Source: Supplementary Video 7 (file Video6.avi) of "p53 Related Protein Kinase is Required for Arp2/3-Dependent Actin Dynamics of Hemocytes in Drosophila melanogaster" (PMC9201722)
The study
The authors use RNAi in Drosophila hemocytes (motile immune blood cells) to ask whether the kinase Prpk has a role in cell shape, the actin cytoskeleton and immune cell behaviour.

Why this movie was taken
It is one of a set filming hemocytes in living pupae, 15-20 h after puparium formation, under different genotypes. Here hemocytes express RNAi against Prpk (Prpk-IR) together with EGFP, both driven by Hml-Gal4. The single grey-scale panel shows the EGFP signal, which marks hemocytes as whole cells; it does not report actin specifically. Each frame is a confocal projection of 15 slices 1 µm apart, 40x objective, one every 2 min; the printed clock runs from 0 to 28 min. Scale bar 50 µm.

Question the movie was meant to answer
How do hemocytes with reduced Prpk move in the living pupa, how far and how fast, and what shapes do they take?

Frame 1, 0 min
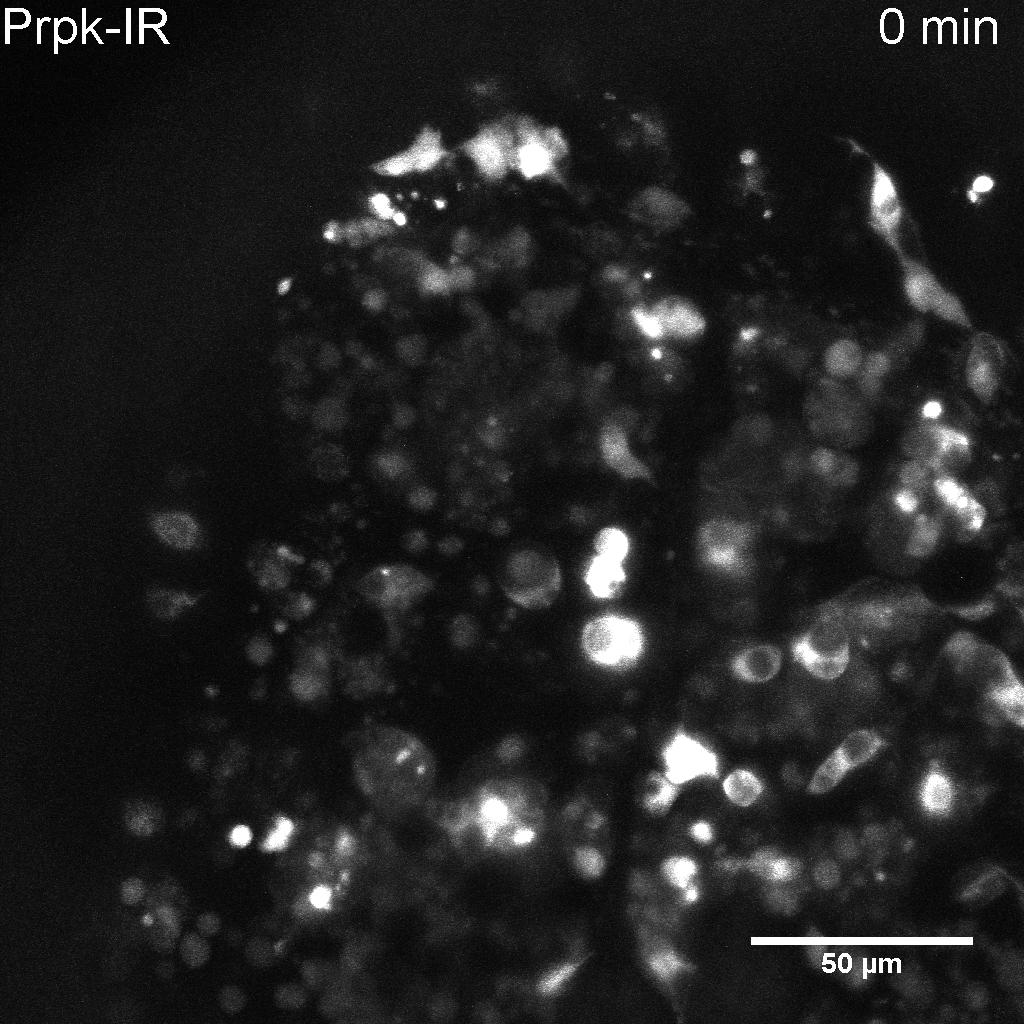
The hemocytes here are macrophage-like blood cells in a pupa whose larval tissues are being dismantled. At this stage, as known from other work, ecdysone makes them motile: they push out actin-rich lamellipodia, retract their rears, and engulf dying muscle, fat body and other debris. Hml-Gal4 drives both EGFP and RNAi against Prpk, the fly relative of yeast Bud32, a kinase of the KEOPS complex, linked in flies to PI3K/TOR-dependent growth. The movie tests whether hemocytes short of Prpk can still polarise and travel. EGFP fills the cell, so it reports outline and position, not actin itself.

At the start, the hemocytes are already mixed in shape. Several are compact and round, about 8–14 µm across; others are drawn out, including two spindle-shaped cells joined end to end over roughly 50 µm and a comma-shaped cell with a tapering tail, so some can still elongate. Broad, thin lamellar fans are not obvious, though thin protrusions may be too dim to see. Some cells wrap a rim of EGFP around a dark round interior, probably an engulfed body, since free EGFP normally enters nuclei. Small bright spheres may be cell fragments; dim globules could be deeper hemocytes or autofluorescent tissue. Speed cannot yet be judged.

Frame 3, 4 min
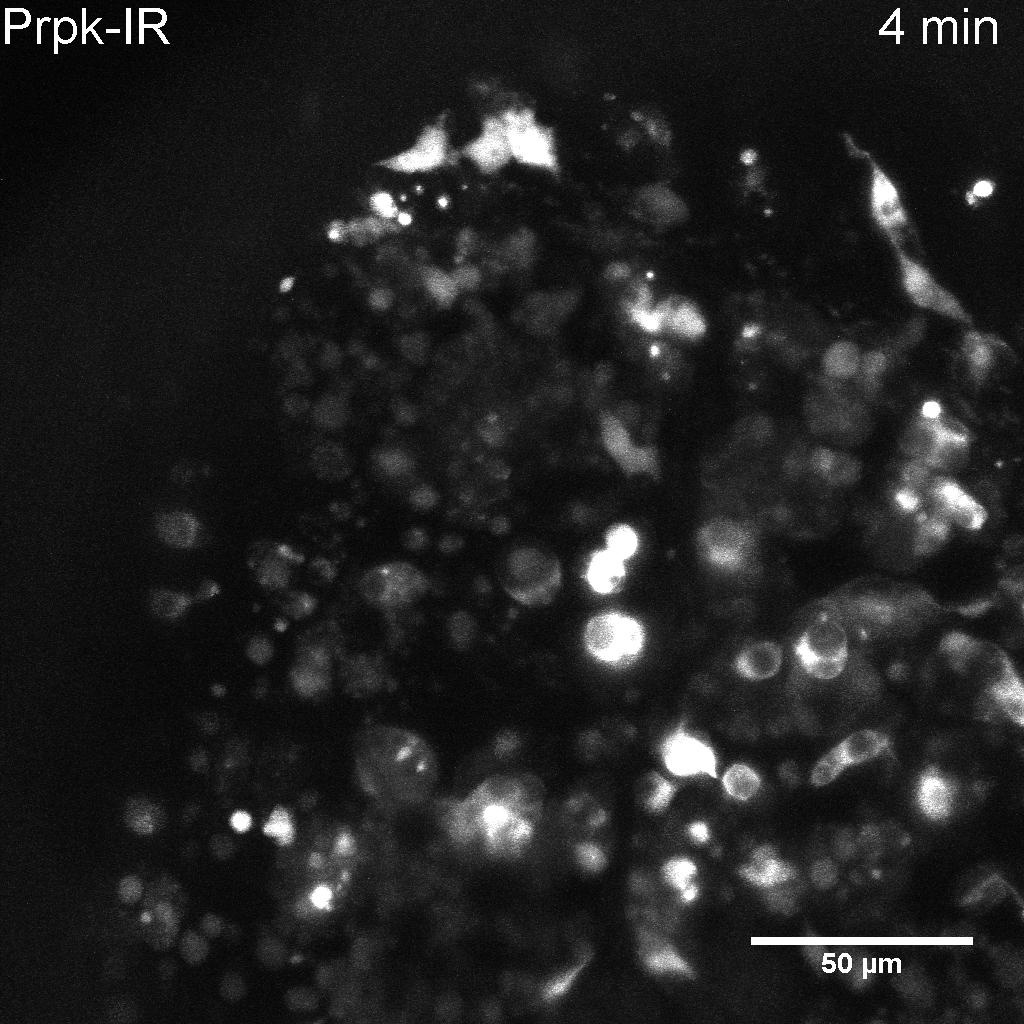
The hemocytes are remodelling their edges, mostly without travelling far: over 4 minutes most bodies shift about 3 µm or less, and the tissue itself drifts by under 0.5 µm. In the cluster at the tissue margin, the brightest cell goes from a rounded mass to an angular, spread form; its outer edge advances about 5 µm and its body follows by about 3 µm, while its triangular neighbour draws out a second point. The dim cell below the joined spindles moves farthest, about 5 µm toward them, as its body fills the thin cap it held on that side. The comma-shaped cell fills out its tapered end into a broad, blunt one. I called that end a tail, but it may be a protrusion into which cytoplasm is flowing. A dim cell at the tissue's outer edge pushes out a thin process with a club-like tip.

Other cells withdraw: a polygonal cell rounds up, leaving short spikes, and two cells lower in the tissue lose thin extensions. So protrusion, contraction and short body shifts all persist under Prpk RNAi. The joined spindles and the ring-shaped, probably cargo-laden cells stay put. This movie alone cannot say whether the generally low displacement comes from Prpk loss.

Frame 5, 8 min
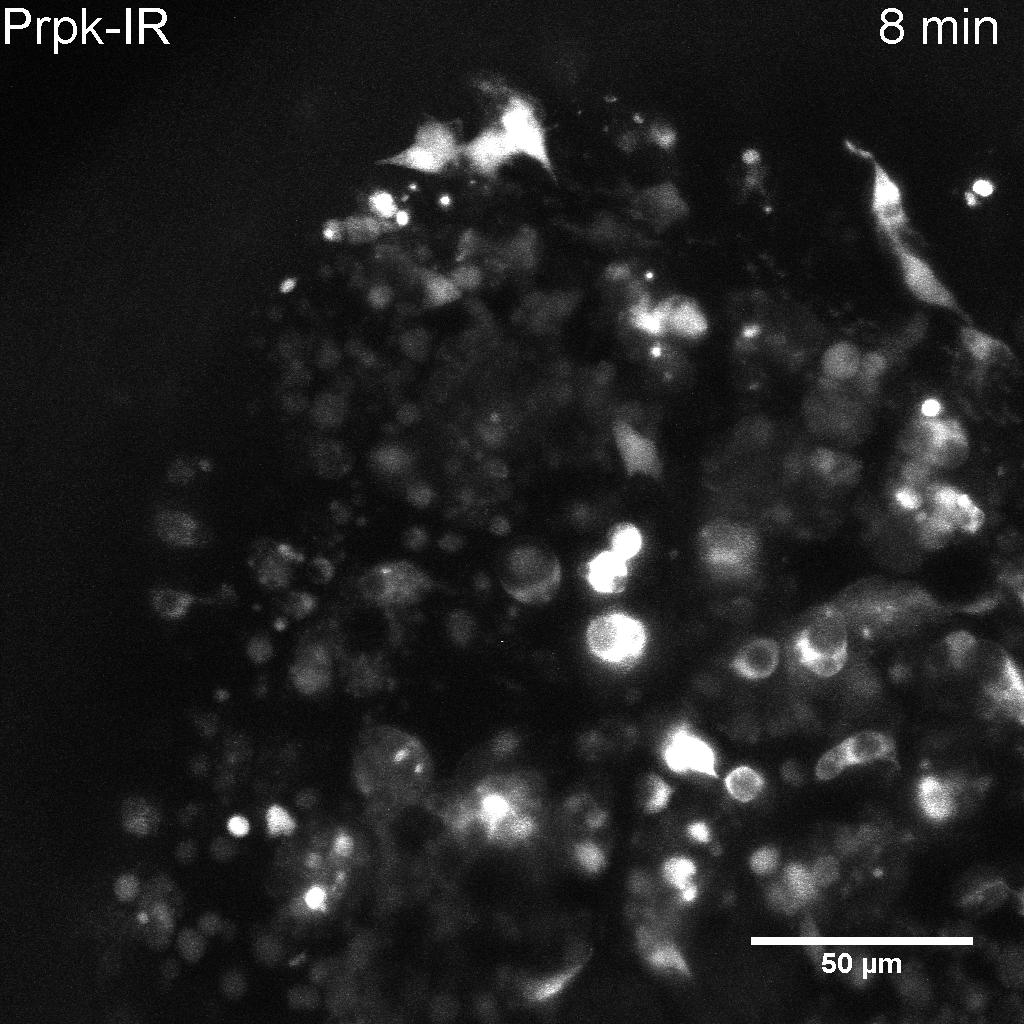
The hemocytes go through parts of the migration cycle, and a few turn it into small net steps. The comma-shaped cell withdraws its narrow end and gathers its cytoplasm at the end that had filled out, so its centre moves about 2-3 µm while the leading edge barely advances. This supports the earlier idea that the blunt end is the front, and shows that rear contraction, probably actomyosin-driven, still works.

At the tissue margin, the brightest cell now peaks outward and tapers to a point behind, and its body follows the peak by about 3 µm, for about 6 µm since the start: it is polarised and moving outward. Its triangular neighbour broadens and loses its newly drawn point, suggesting a short-lived protrusion. The crescent cell deeper in the tissue lengthens slightly. An irregular mass nearby resolves into a round body and a dimmer remainder about 10 µm apart: perhaps two overlapping cells separating, or one fragmenting.

The bright beaded and ring-shaped cells stay put, so motility differs between cells. Whether Prpk loss causes that remains open.

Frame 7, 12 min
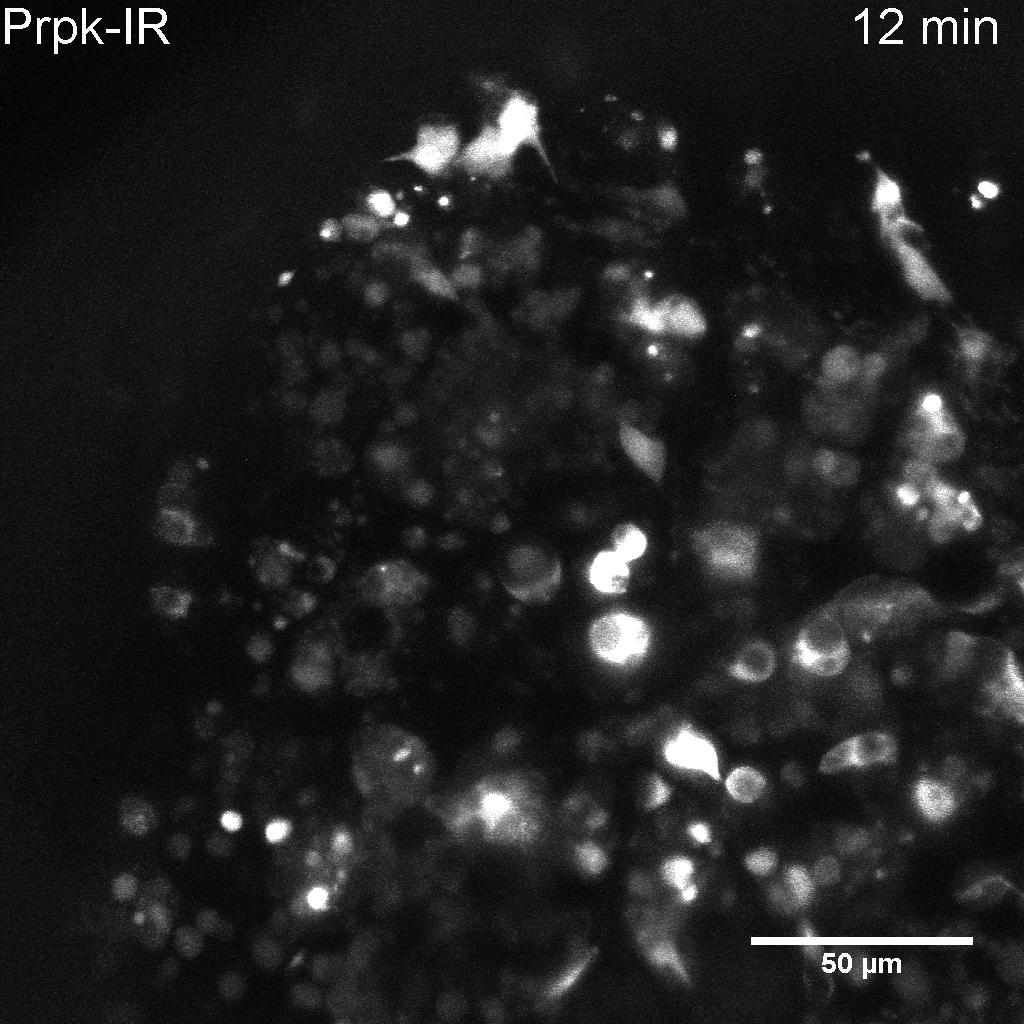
The hemocytes now mostly contract, pulling in extensions while most bodies stay in place. The joined spindle cells show this best: the outer process shrinks by about 4 µm to a small knob, and the opposite end withdraws its taper, so the link to the next cell thins. The pair shortens from roughly 47 to 41 µm, and a small spur appears at its waist. Because both ends draw in, tension between anchored ends, or failing adhesion at both, is more likely than rear retraction in a travelling cell. Earlier I called this pair static; only its bodies are.

At the tissue margin, the triangular cell rounds up and leaves a thin thread, probably a retraction fibre at a persistent adhesion. The brightest cell does the same at its back, but as part of travel: it gathers its rear behind its outward front by about 2 µm and strings out a long trailing thread. A dim cell at the tissue's outer edge loses a process of about 10 µm, now a faint remnant. Extension continues too: a dim cell beneath the margin lengthens into a spindle.

So contractility and shape change persist under Prpk RNAi, with only small steps of the cell bodies. This movie alone cannot assign that to Prpk loss.

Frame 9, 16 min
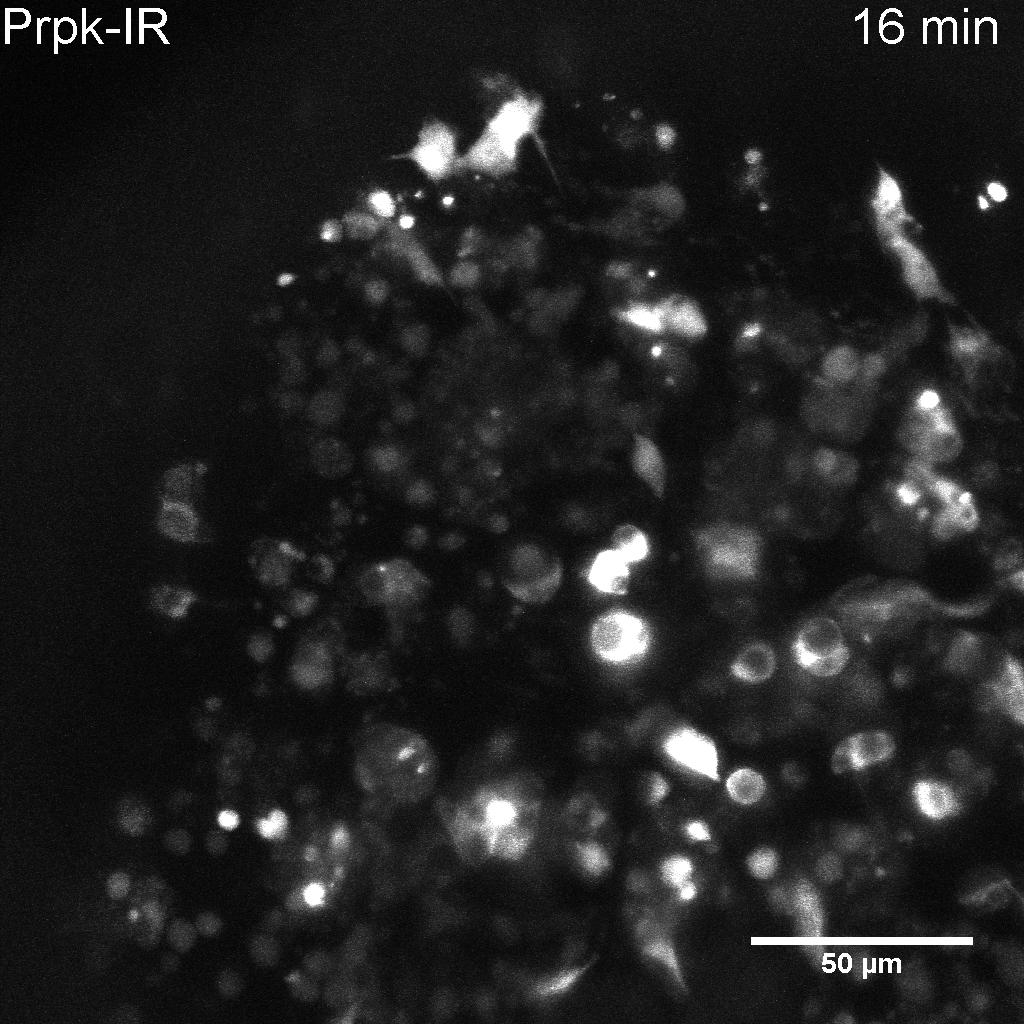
A few hemocytes now carry their whole bodies forward instead of only reshaping. The spindle beneath the margin makes the largest step: it had stretched a dim process toward the margin, and its body now slides about 7 µm along it in 4 min, leaving a faint trailing thread. A cell low in the tissue, rounded above a thin process, does something similar: its body lengthens along that process and its centre shifts about 5 µm, while neighbouring round cells stay put. Cytoplasm probably follows an already anchored protrusion in both, though in the lower case the process could belong to an underlying cell that overlaps in the projection. The comma-shaped cell above the bright beaded pair narrows into a small spindle and moves about 3 µm, continuing toward the end I took as its front.

The joined spindle pair loses its outer knob, completing that withdrawal, while fine strands still tie its other end to the neighbour. The triangular marginal cell keeps its thread, supporting a persistent adhesion. Ring-shaped cells remain nearly static. Prpk RNAi therefore does not abolish movement here; whether it slows it needs a control.

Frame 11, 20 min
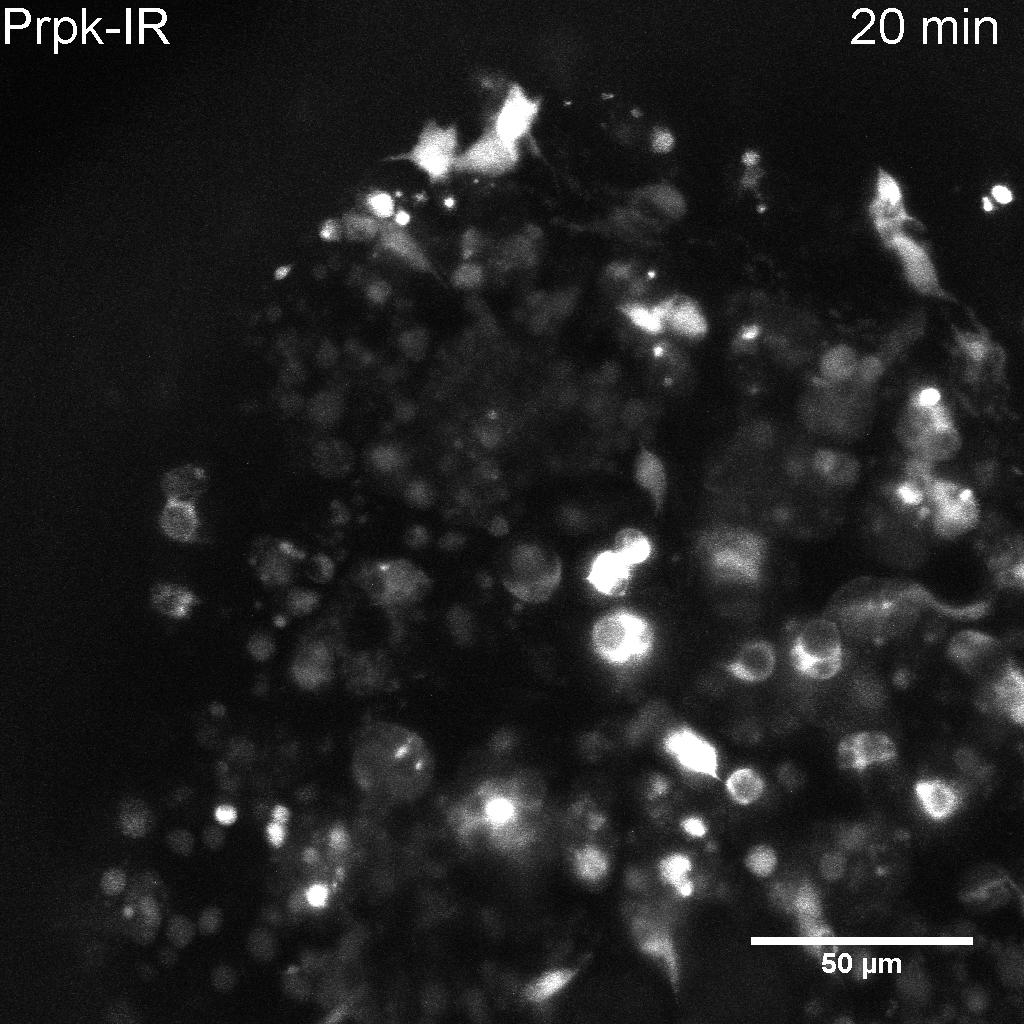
Sustained advance is uneven among the Prpk-depleted hemocytes. The spindle beneath the margin keeps going: its body moves another 4-5 µm toward the margin, with its thin rear thread trailing behind, so over 8 minutes it has averaged well over 1 µm/min. The small spindle above the bright beaded pair, formerly the comma-shaped cell, moves about 3 µm more in the same direction, its front tapering and a fine point trailing, at roughly 0.8 µm/min. Both hold their polarity over successive intervals. The lower cell that had surged along its process stalls, its body barely shifting, so that surge was not sustained at once.

Elsewhere, cells reshape in place. The ring-shaped cells are less passive than I implied: one draws its cytoplasm into a small point and another becomes angular around its dark interior, so probable cargo does not prevent cortical remodelling. At the margin, the rounded cell keeps its thread while growing new corners. The brightest cell's outer edge advances a further 2 µm while its trailing thread shortens and fades, probably by withdrawal. The joined spindles barely change. None of this can be assigned to Prpk loss from this movie alone.

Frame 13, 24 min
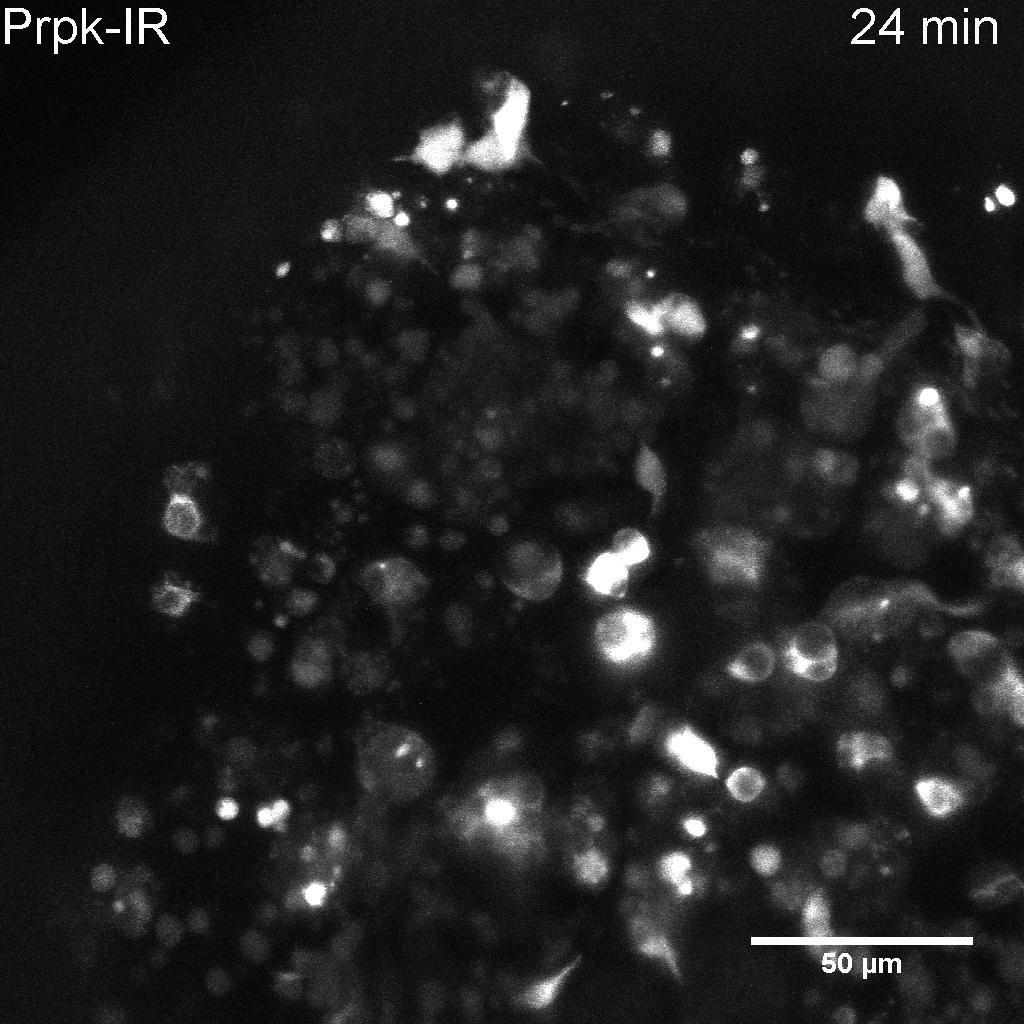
The hemocytes again reshape and contract more than they travel, and the two that had advanced most steadily slow or halt. The small spindle above the bright beaded pair moves less than about 1 µm in 4 minutes while staying tapered at both ends, so its polarised shape outlasts its movement. The spindle beneath the margin ends its run against the bright bodies there: it gains only about 2 µm as it draws in its trailing process and shortens. The lower cell that had stalled begins to move again, bringing up its rear by about 2 µm and becoming more compact.

Contraction is clear at the tissue margin. The brightest cell loses its angular corners and becomes a smooth column, with a dimmer cell spreading as a broader base at its foot, while the cell next to them stays compact and keeps its thread. The outer member of the joined pair compacts into a rounded head, but fine strands still tether the lower cell to its neighbour. Cortical tension against persistent adhesions probably explains this. Two bright spheres low in the tissue swing around each other, perhaps passively. Prpk's contribution remains untestable from this movie alone.

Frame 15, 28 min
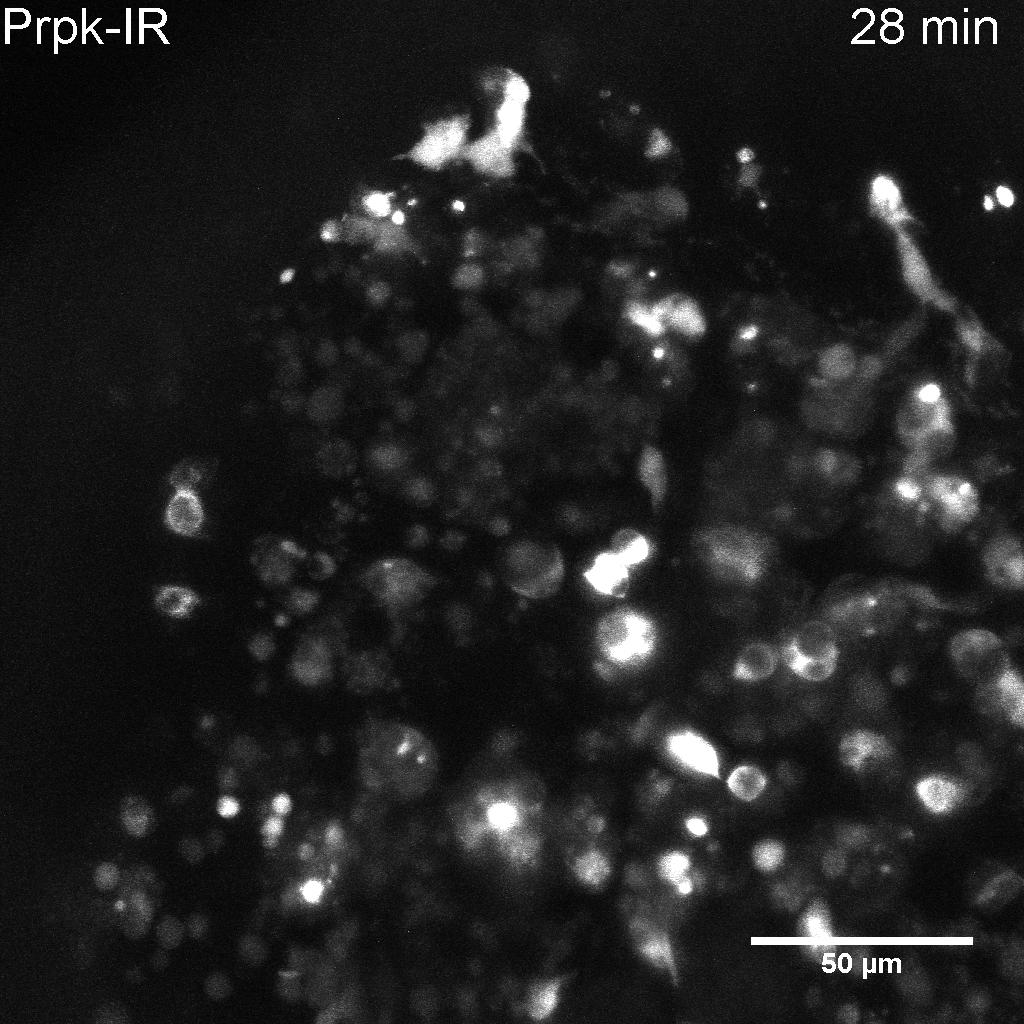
The hemocytes end the recording still remodelling, and the contraction at some adhesions now partly reverses. The joined spindle pair tightens its outer head into a small ball, but the lower cell lengthens into the fine strands that tied it to the neighbour, while that neighbour edges toward it, so the three form a nearly continuous chain. Cytoplasm can therefore re-enter the strands' path, and they are probably live adhesive contacts rather than remnants.

Two cells still advance: the lower cell that had surged earlier brings its rear forward by about 3 µm and compacts, and the brightest marginal cell extends and shifts outward by about 2.5 µm. Elsewhere contraction dominates. A tailed cell low in the tissue pulls in its process by about 5 µm and rounds into a body that shifts only about 2 µm, and the lower of two ring-shaped cells at the outer edge loses its spikes and becomes a smooth oval. The small spindle remains stalled.

Over 28 minutes, these Prpk-depleted cells protrude, contract and sometimes advance. The best travellers make runs of about 10-20 minutes, then stop; most cells never begin one. Protrusion may be poorly coupled to adhesion turnover, but nothing here reports adhesions, and whether Prpk loss causes this requires the control.

